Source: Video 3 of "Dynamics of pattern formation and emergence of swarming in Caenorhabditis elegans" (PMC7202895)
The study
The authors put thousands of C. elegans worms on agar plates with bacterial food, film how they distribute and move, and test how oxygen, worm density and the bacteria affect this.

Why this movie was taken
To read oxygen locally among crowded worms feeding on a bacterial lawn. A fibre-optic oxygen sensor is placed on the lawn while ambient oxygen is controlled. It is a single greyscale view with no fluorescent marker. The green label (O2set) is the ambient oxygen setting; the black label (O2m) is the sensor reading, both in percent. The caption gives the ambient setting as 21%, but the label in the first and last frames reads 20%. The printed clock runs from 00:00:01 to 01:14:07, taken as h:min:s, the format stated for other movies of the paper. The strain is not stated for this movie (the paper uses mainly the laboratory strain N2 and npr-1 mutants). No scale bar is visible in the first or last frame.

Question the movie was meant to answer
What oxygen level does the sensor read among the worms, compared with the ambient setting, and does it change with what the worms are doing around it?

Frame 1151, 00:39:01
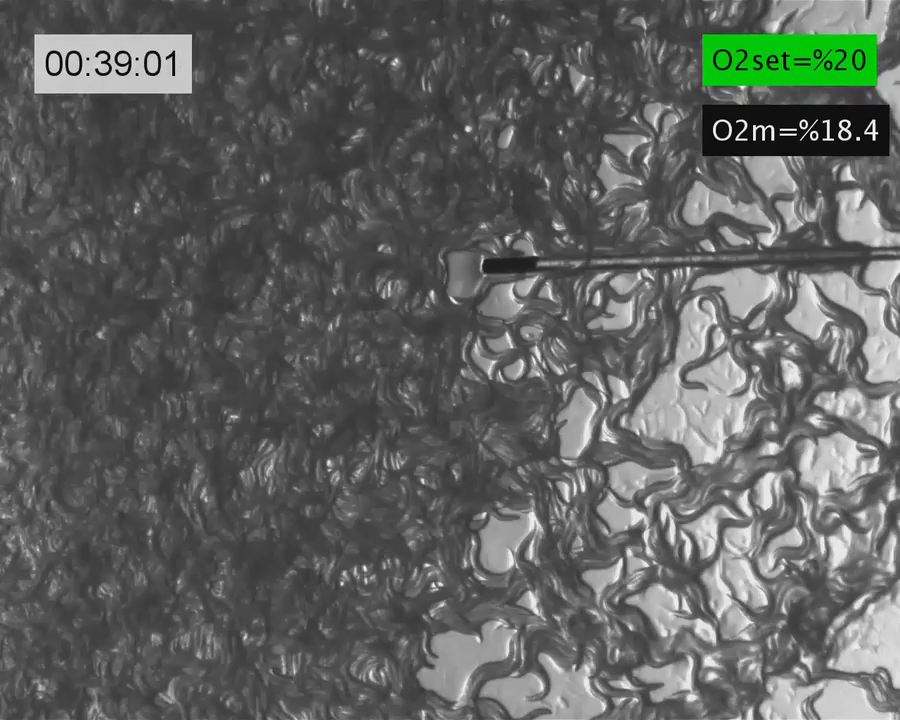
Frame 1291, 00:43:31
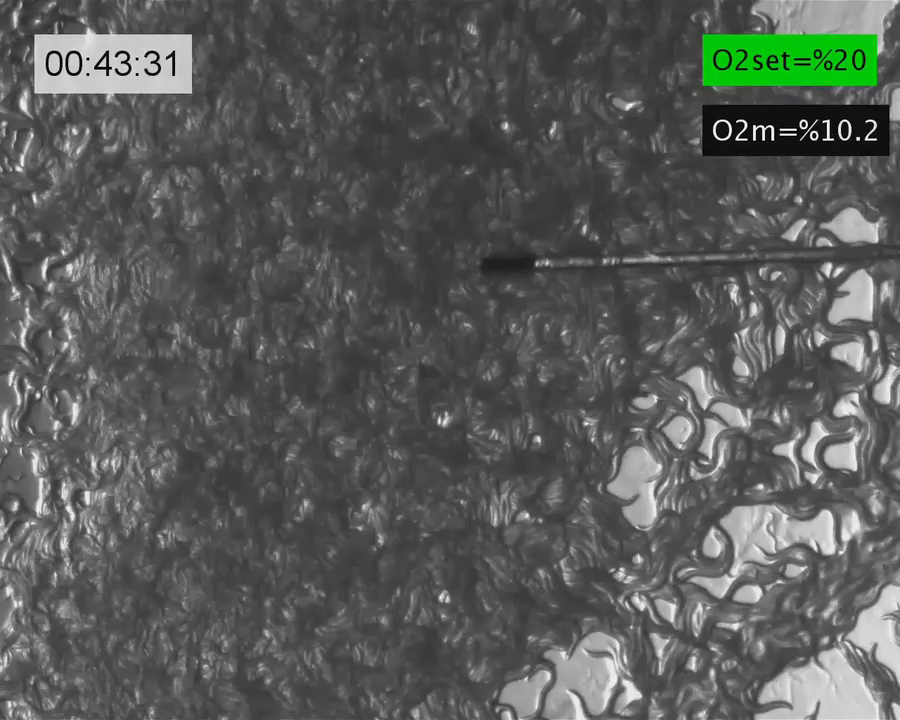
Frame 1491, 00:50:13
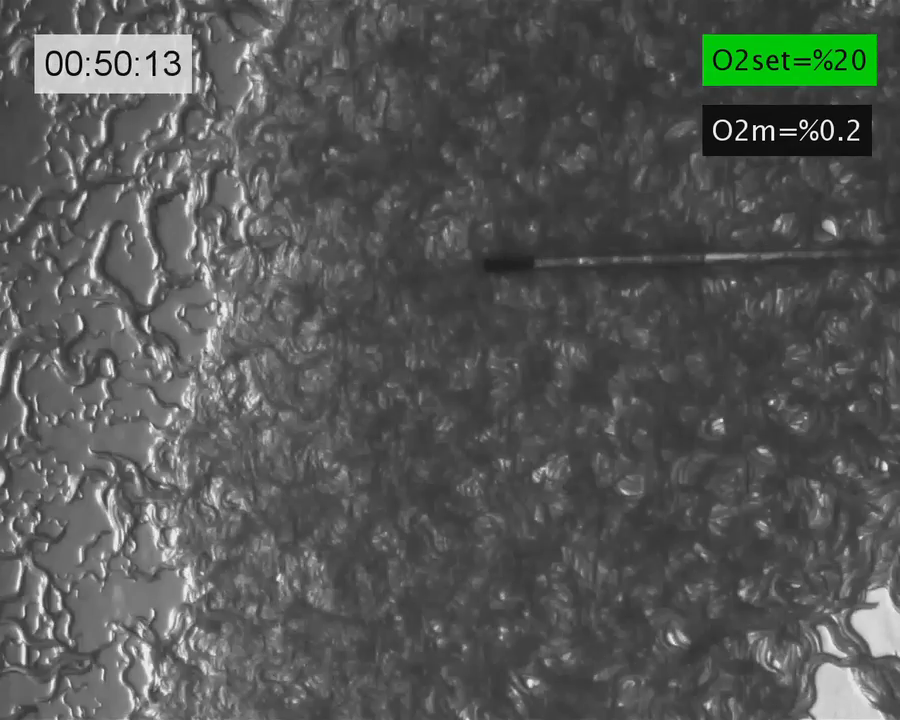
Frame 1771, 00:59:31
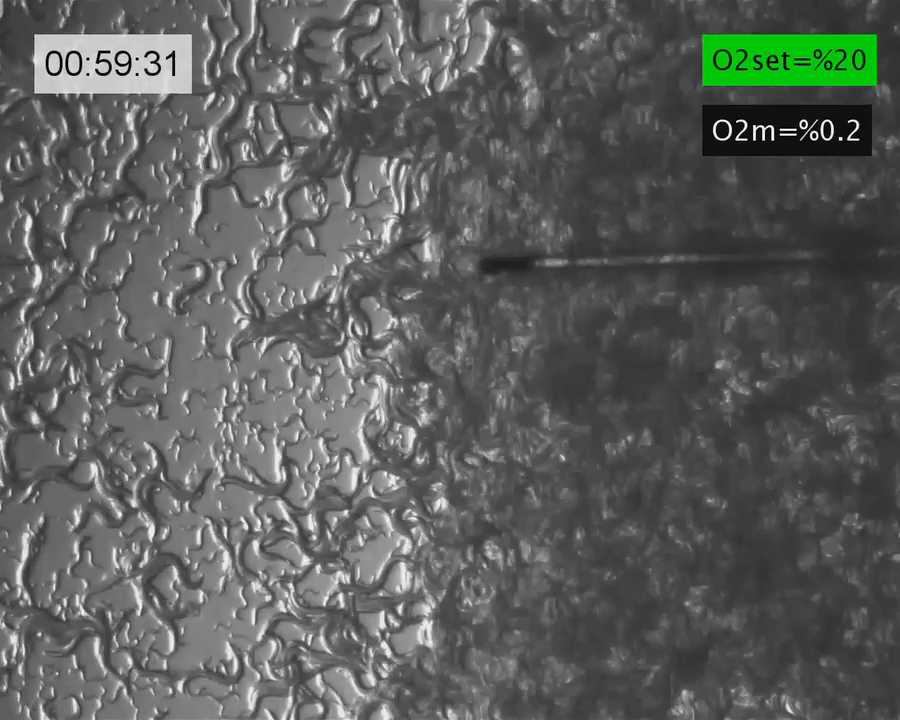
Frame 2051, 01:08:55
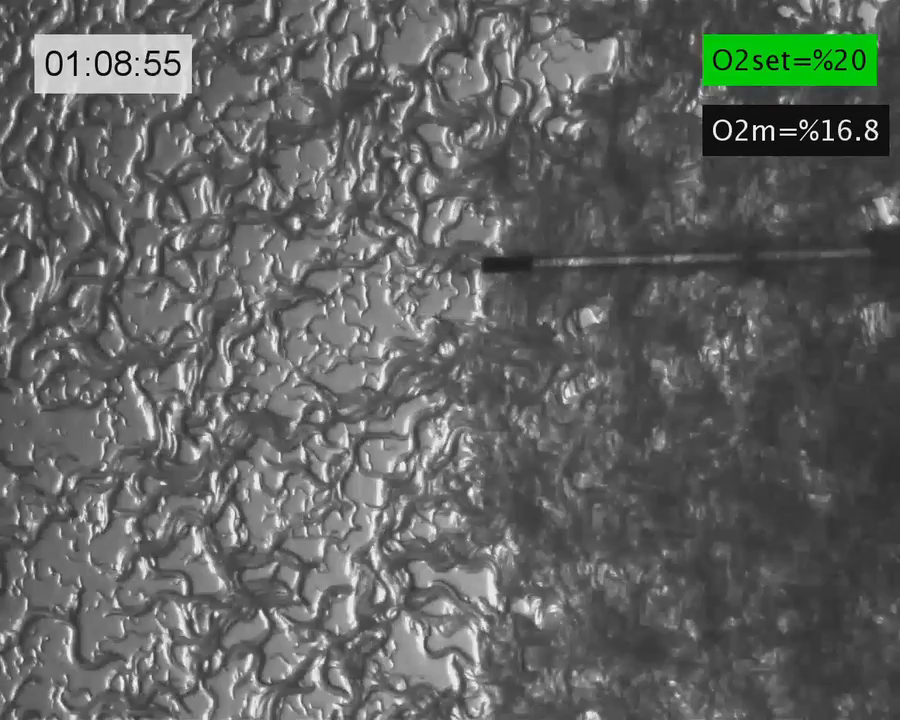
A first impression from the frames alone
The swarm's oxygen profile is asymmetric from front to rear. Seen: at the front, oxygen is still 17.6% with the tip already inside the sheet and the margin past it. At the rear, the tip reads 0.0 to 0.2% with open ground less than about a body length away, and only flickers (6.8%, 5.6%, 4.2%) until the edge reaches it. Bodies can be told apart in the early sheet but blur together in the later pile. Inference: the front is thin and ventilated, while the rear is thick or slower moving, so worms would meet a shallow gradient on entry and a steep wall of oxygen on exit. That wall could help hold them in. Because one probe samples at different times, an overall thickening of the swarm with time could give the same result.

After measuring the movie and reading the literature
Worm swarm's lopsided oxygen reading probably reflects the probe
In one passage of a worm swarm over one oxygen probe, the reading stayed high well inside the arriving edge and near zero close to the departing edge, but the jump at exit came while the swarm edge stood still and the authors say the probe is valid only when fully submerged, so the record does not show different oxygen gradients at the swarm's front and rear.

The swarm moves left to right over a fibre whose tip lies at mid-field and whose shaft extends right. This is one passage of one swarm. The first reader saw correctly: oxygen was still 17.6% with the tip inside the arriving sheet and the dense margin roughly 100-200 px ahead. At the rear it was near zero with the margin 35-45 px from the tip, then jumped. The record is lopsided relative to the visible edges. Flickering, however, is not special to the rear: three of six rebounds follow entry.

A lopsided oxygen profile does not follow. The test it needs, both edges mapped at once, cannot be done here. The strongest evidence against it is the exit. Oxygen rises from 1.2 to 13.8% in 12 s, while the mean rear margin stays within 3 px. A gradient sliding past a tip would not do this; fluid letting go of the tip could. Sensor lag is too short, since the same sensor falls from 10.2 to 0.8% in 12 s. At entry the probe's black end loses its glint and gains a soft halo as oxygen drops, as expected if it is being submerged.

The authors say as much. Fig 2a shows this trace and ascribes the drop to complete coverage of the fibre. Methods requires the probe to be entirely in swarm fluid and warns that the meniscus alters readings until it breaks. Pushing the sensor into bacterial suspension gives a similar abrupt fall.

Several results limit this reading. I measured how sharp the black end looks. It is high before entry, low while covered, and high after exit, but that is one cycle. At individual flickers it rises in only three of six, close to the 37% chance rate, and its steps at entry and exit rank 9th to 32nd of 281. The largest entry step precedes the oxygen fall by 1.5 min, and late dips to 7.4% occur with the end looking sharp. Wetting is therefore inferred, not seen.

The reader's thin front and thick rear are also untested. Sheet grey level at the tip is alike early and late, but it saturates. The paper finds more bacteria at the front and models symmetric edges in a static cluster. A thin front would itself leave a fibre uncovered, so a real difference stays possible, at about 0.12. None of three other movies opened carries a sensor reading. I judge the pattern real in the record but probably (0.75) a property of probe coverage.

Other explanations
1. Real asymmetric gradient (thin ventilated front, thick rear). For: bodies are distinguishable early and blurred later; a thin front would also explain late coverage. Against: the exit step with a stationary margin; no grey-level difference at the tip; bacteria are densest at the front (Fig 4g,h), which would predict more depletion there; the paper's model of a cluster gives mirror-image edges (Fig 3 supplement 4), though that model is of a non-moving cluster with no food depletion. About 0.12 as main cause.
2. Whole swarm thickens with time. For: at x=650 grey falls 99 to 64 between 40 and 62 min, partly the margin passing. Against: does not give a 12 s exit jump. About 0.08.
3. Sensor lag with a faster front than rear (rear margin moved only about 50 px in 12 min). Against: O2 fell 10.2 to 0.8% in 12 s and rose 0.8 to 6.8% in 6 s. About 0.03.
4. Label or splice fault. Against: the published Fig 2a has the same trace. About 0.02.

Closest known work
Nearest: PMC7202895 (source paper, opened): same trace, drop ascribed to fibre coverage, general meniscus caveat. What is left as new is only the measured offset between the oxygen steps and the two visible edges, and the stationary margin at exit. PMC6522220 (opened in passages): swarming driven by local food depletion; reports that Rogers et al. 2006 found low oxygen inside clumps and argues such steep gradients are unlikely from worm respiration; no front-rear oxygen comparison in the passages read. Rogers et al. 2006 was not opened. Six searches showed no measured front-rear oxygen profile in a worm swarm among titles and openings.

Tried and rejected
First edge tracker used an illumination estimate from worm-covered ground; unusable. A largest-dark-run tracker jumped in the patchy network; replaced by threshold crossings at several levels. Optical slope of both margins at the same instant gave no consistent asymmetry, and the front was leaving the field under uneven light. Sheet darkness as thickness: saturates. Probe sharpness as proof of uncovering: failed as an event test (3 of 6 flickers against 37% chance), and its steps at entry and exit are not outliers (ranks 9-32 of 281), so it is kept only as description. Correlation within the covered period is moderate (0.41). No scale bar; body length by eye.

